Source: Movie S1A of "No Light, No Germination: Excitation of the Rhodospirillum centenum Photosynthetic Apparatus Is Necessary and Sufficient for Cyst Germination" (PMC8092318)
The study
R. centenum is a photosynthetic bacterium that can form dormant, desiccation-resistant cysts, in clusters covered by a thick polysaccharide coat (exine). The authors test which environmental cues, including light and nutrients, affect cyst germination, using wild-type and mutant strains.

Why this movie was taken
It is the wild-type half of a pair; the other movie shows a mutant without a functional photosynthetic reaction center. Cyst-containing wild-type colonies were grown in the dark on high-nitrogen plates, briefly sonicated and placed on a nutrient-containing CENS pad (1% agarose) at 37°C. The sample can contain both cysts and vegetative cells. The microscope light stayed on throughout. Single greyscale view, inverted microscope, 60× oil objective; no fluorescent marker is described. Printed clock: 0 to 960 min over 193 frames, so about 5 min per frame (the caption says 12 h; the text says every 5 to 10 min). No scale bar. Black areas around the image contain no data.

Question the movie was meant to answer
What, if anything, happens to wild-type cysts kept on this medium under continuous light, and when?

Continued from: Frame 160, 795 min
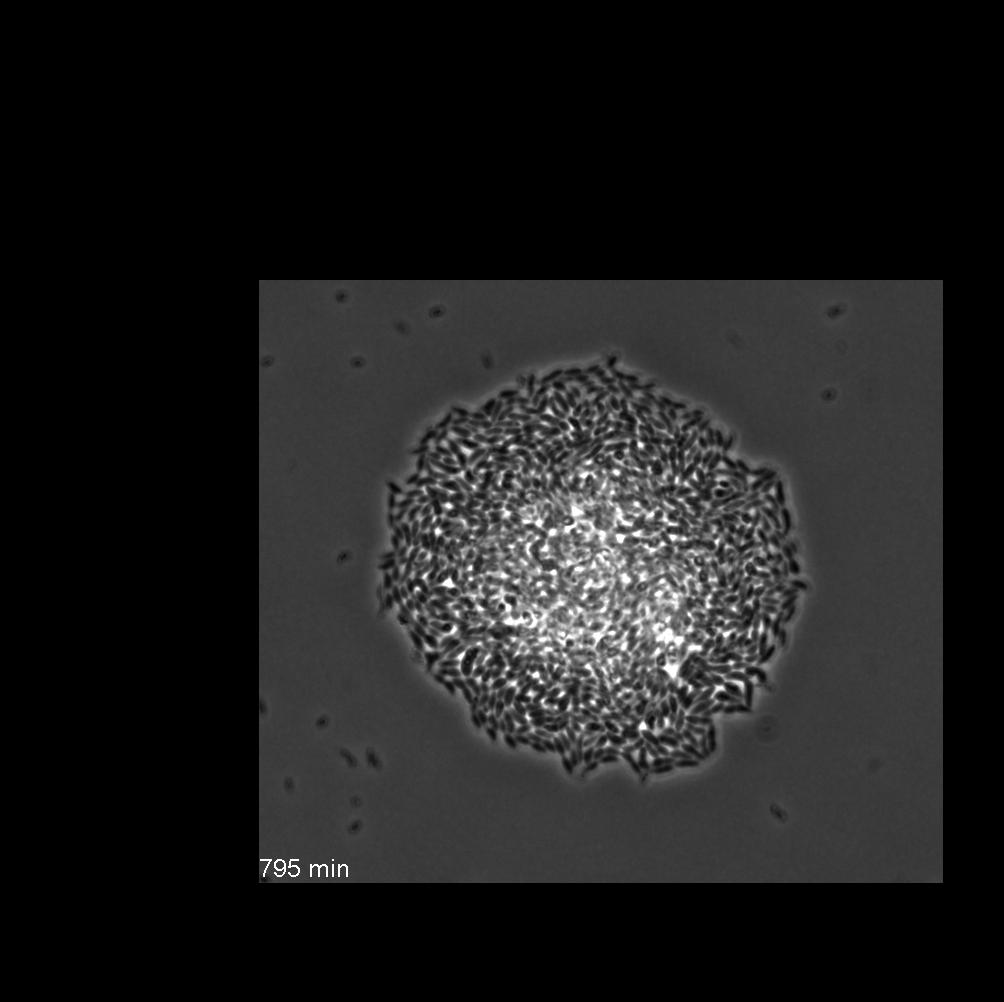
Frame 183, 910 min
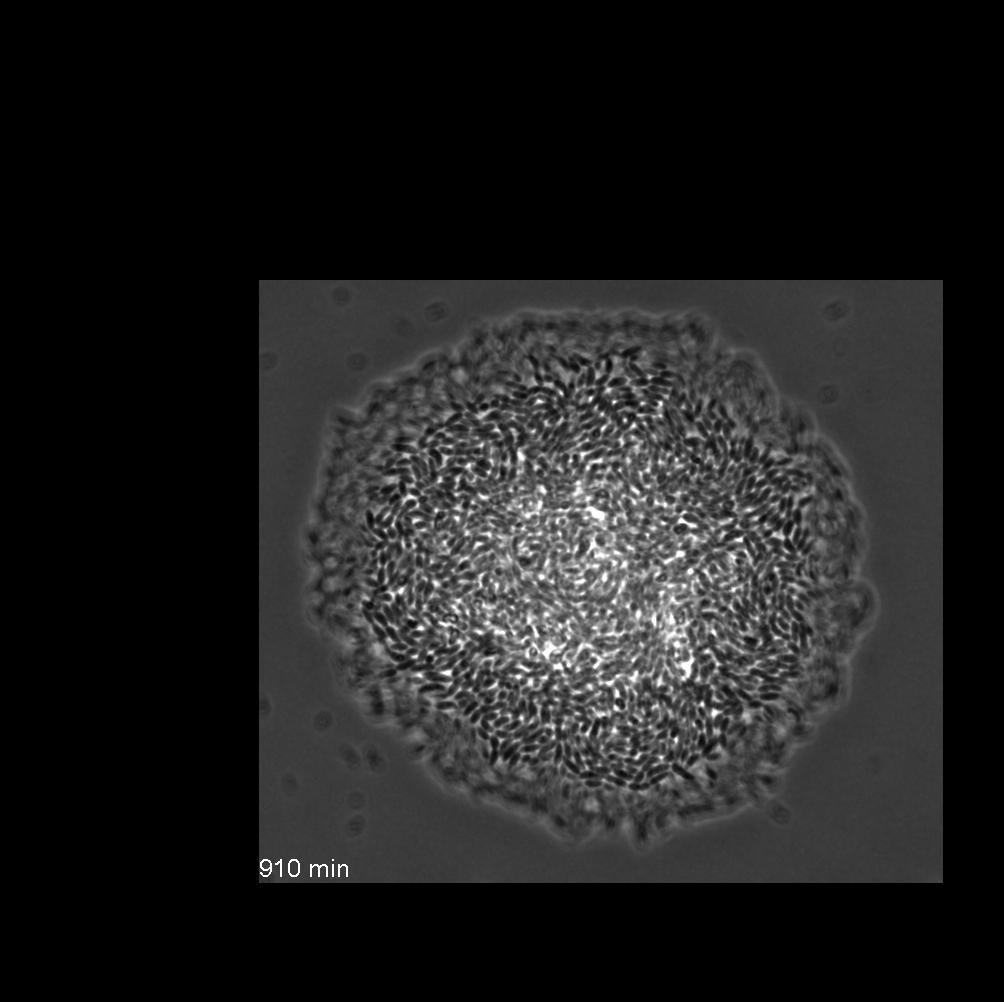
The germinated cells are now building a thicker colony as well as a wider one. The area grows about 1.7-fold again, but over 115 min rather than 95. The spread is steady throughout, so the edge is advancing slightly more slowly in proportion. Division may be slowing under crowding, or more daughters may be going into upper or lower layers.

Layering is well supported: from about 850 min the rim loses sharpness while rods further in stay crisp, so these cells lie at different depths. The free cells blur too, so focus has shifted; the faint rim is not cells dying or dissolving. Crowded growth probably buckles cells out of the plane, while neighbours align in arcs and radial patches.

The pale centre fills with fine rods, leaving the original cysts largely unrecognisable. The lagging pair can no longer be followed, so its fate is unknown. Free cells beyond the edge still show no growth, and the colony overruns those nearest its upper and left sides.

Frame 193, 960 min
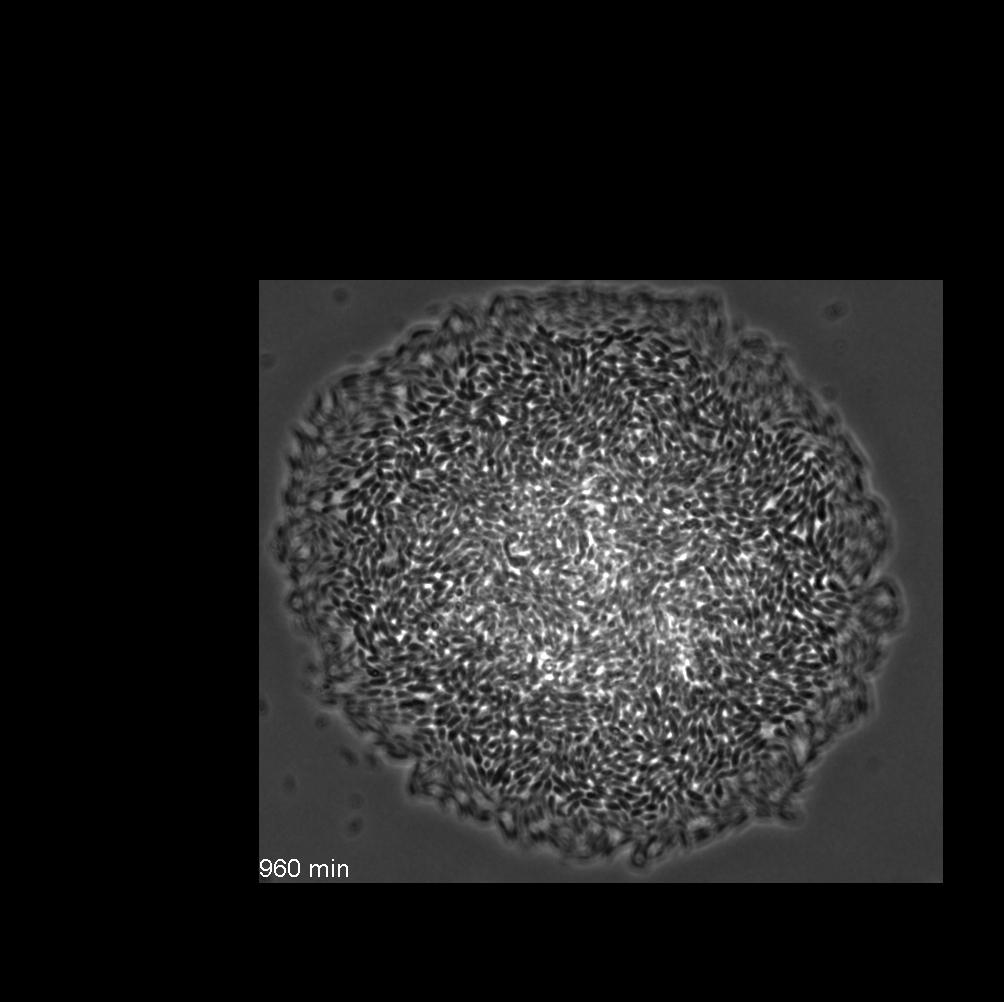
The germinated cells are still dividing and pushing the colony outward, which grows about 1.2-fold in area over 50 min. That is slightly slower in proportion than before, but the edge advances at roughly its earlier speed. Near-constant advance would fit a colony whose spread depends increasingly on cells near its margin while inner growth goes into layers, although slower division inside would look similar.

The sharply focused rods spread outward together with the blurred rim, which keeps a similar width until about 940 min, then narrows and partly sharpens by 960. Some free cells sharpen too, so focus has probably drifted back; the rim's width is therefore a poor measure of how far the layers extend. It still shows that rods near the margin lie at a different depth from those inside. A few small ring-like cells ride outward with their neighbours and may be upright rods or unreleased round cells.

The colony overruns or reaches more free cells, and those left outside still show no growth. Wild-type cysts thus first released cells between 380 and 390 min and founded a growing vegetative population; whether light drove this still rests on the mutant.

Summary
*R. centenum* cysts are resting cells packed in a shared exine coat; to germinate they must restart metabolism, escape the coat and resume division. At 0 min about two dozen round cysts form a compact cluster and look dormant. While still closed, the cluster swells smoothly and ever faster, by about 4% in area at 120 min, 12% at 240 and 28% at 360, probably because the cysts take up water and then grow inside the coat. The first cells come out between 380 and 390 min, and some shift or turn beside the cluster before settling; by 480 min they fringe much of the border. Release continues packet by packet, so germination is asynchronous; by 595 min more than a hundred cells surround the remaining packets. Elongation and division then take over: colony area doubles in a little over two hours between 595 and 795 min. After about 850 min the cells clearly lie in several layers, and the colony is still expanding at 960 min. The scattered free cells never visibly grow.

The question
Wild-type cysts germinate on this medium under continuous light. The movie answers what happens clearly, and when quite precisely: every cell is inside at 380 min, one bulges out at 385 and two bodies lie outside at 390, close to the 5.5 to 6 h reported for this species (PMC7117780). The 480 and 595 min frames show release, and those at 795 and 960 min show a proliferating colony. The non-growing free cells make outside contamination an unlikely source. The movie does not show when germination begins inside the coat, or whether every cyst germinates, since the last packets are lost under the colony. In the companion movie, a cluster lacking a working reaction center also swells, by about 27% at 360 min, but releases no cell by 690 min. That fits photosynthesis helping cysts to complete germination rather than to swell, but it compares single clusters under different optics; replicates and a dark wild-type control are needed to separate light from nutrients.

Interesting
1. The cysts produce a colony while the scattered free cells stay inert for 16 h. Those cells may be dead, damaged by sonication or deeply dormant. I am confident they do not grow, but unsure why. Viability staining, and imaging an unsonicated sample, would test this.

2. Packets open in local bursts, with the upper lobe filling between 480 and 485 min and the lower margin between 545 and 555, while neighbouring packets stay compact. Each shared coat may yield as a unit, through enzymes or pressure from the cells inside. The bursts are clear; the mechanism is a guess. The mutant cluster swells without opening, which hints that swelling alone is not enough. Labelled exine, osmotic shifts and mutants in candidate coat-degrading enzymes could separate these causes.

3. The colony's proportional expansion slows late, while its edge advances at a nearly constant speed as layers form. Growth may be directed partly into depth, or slow in the crowded interior. Layering is well supported, slower division is not. Confocal stacks with a fluorescent growth reporter would distinguish them.

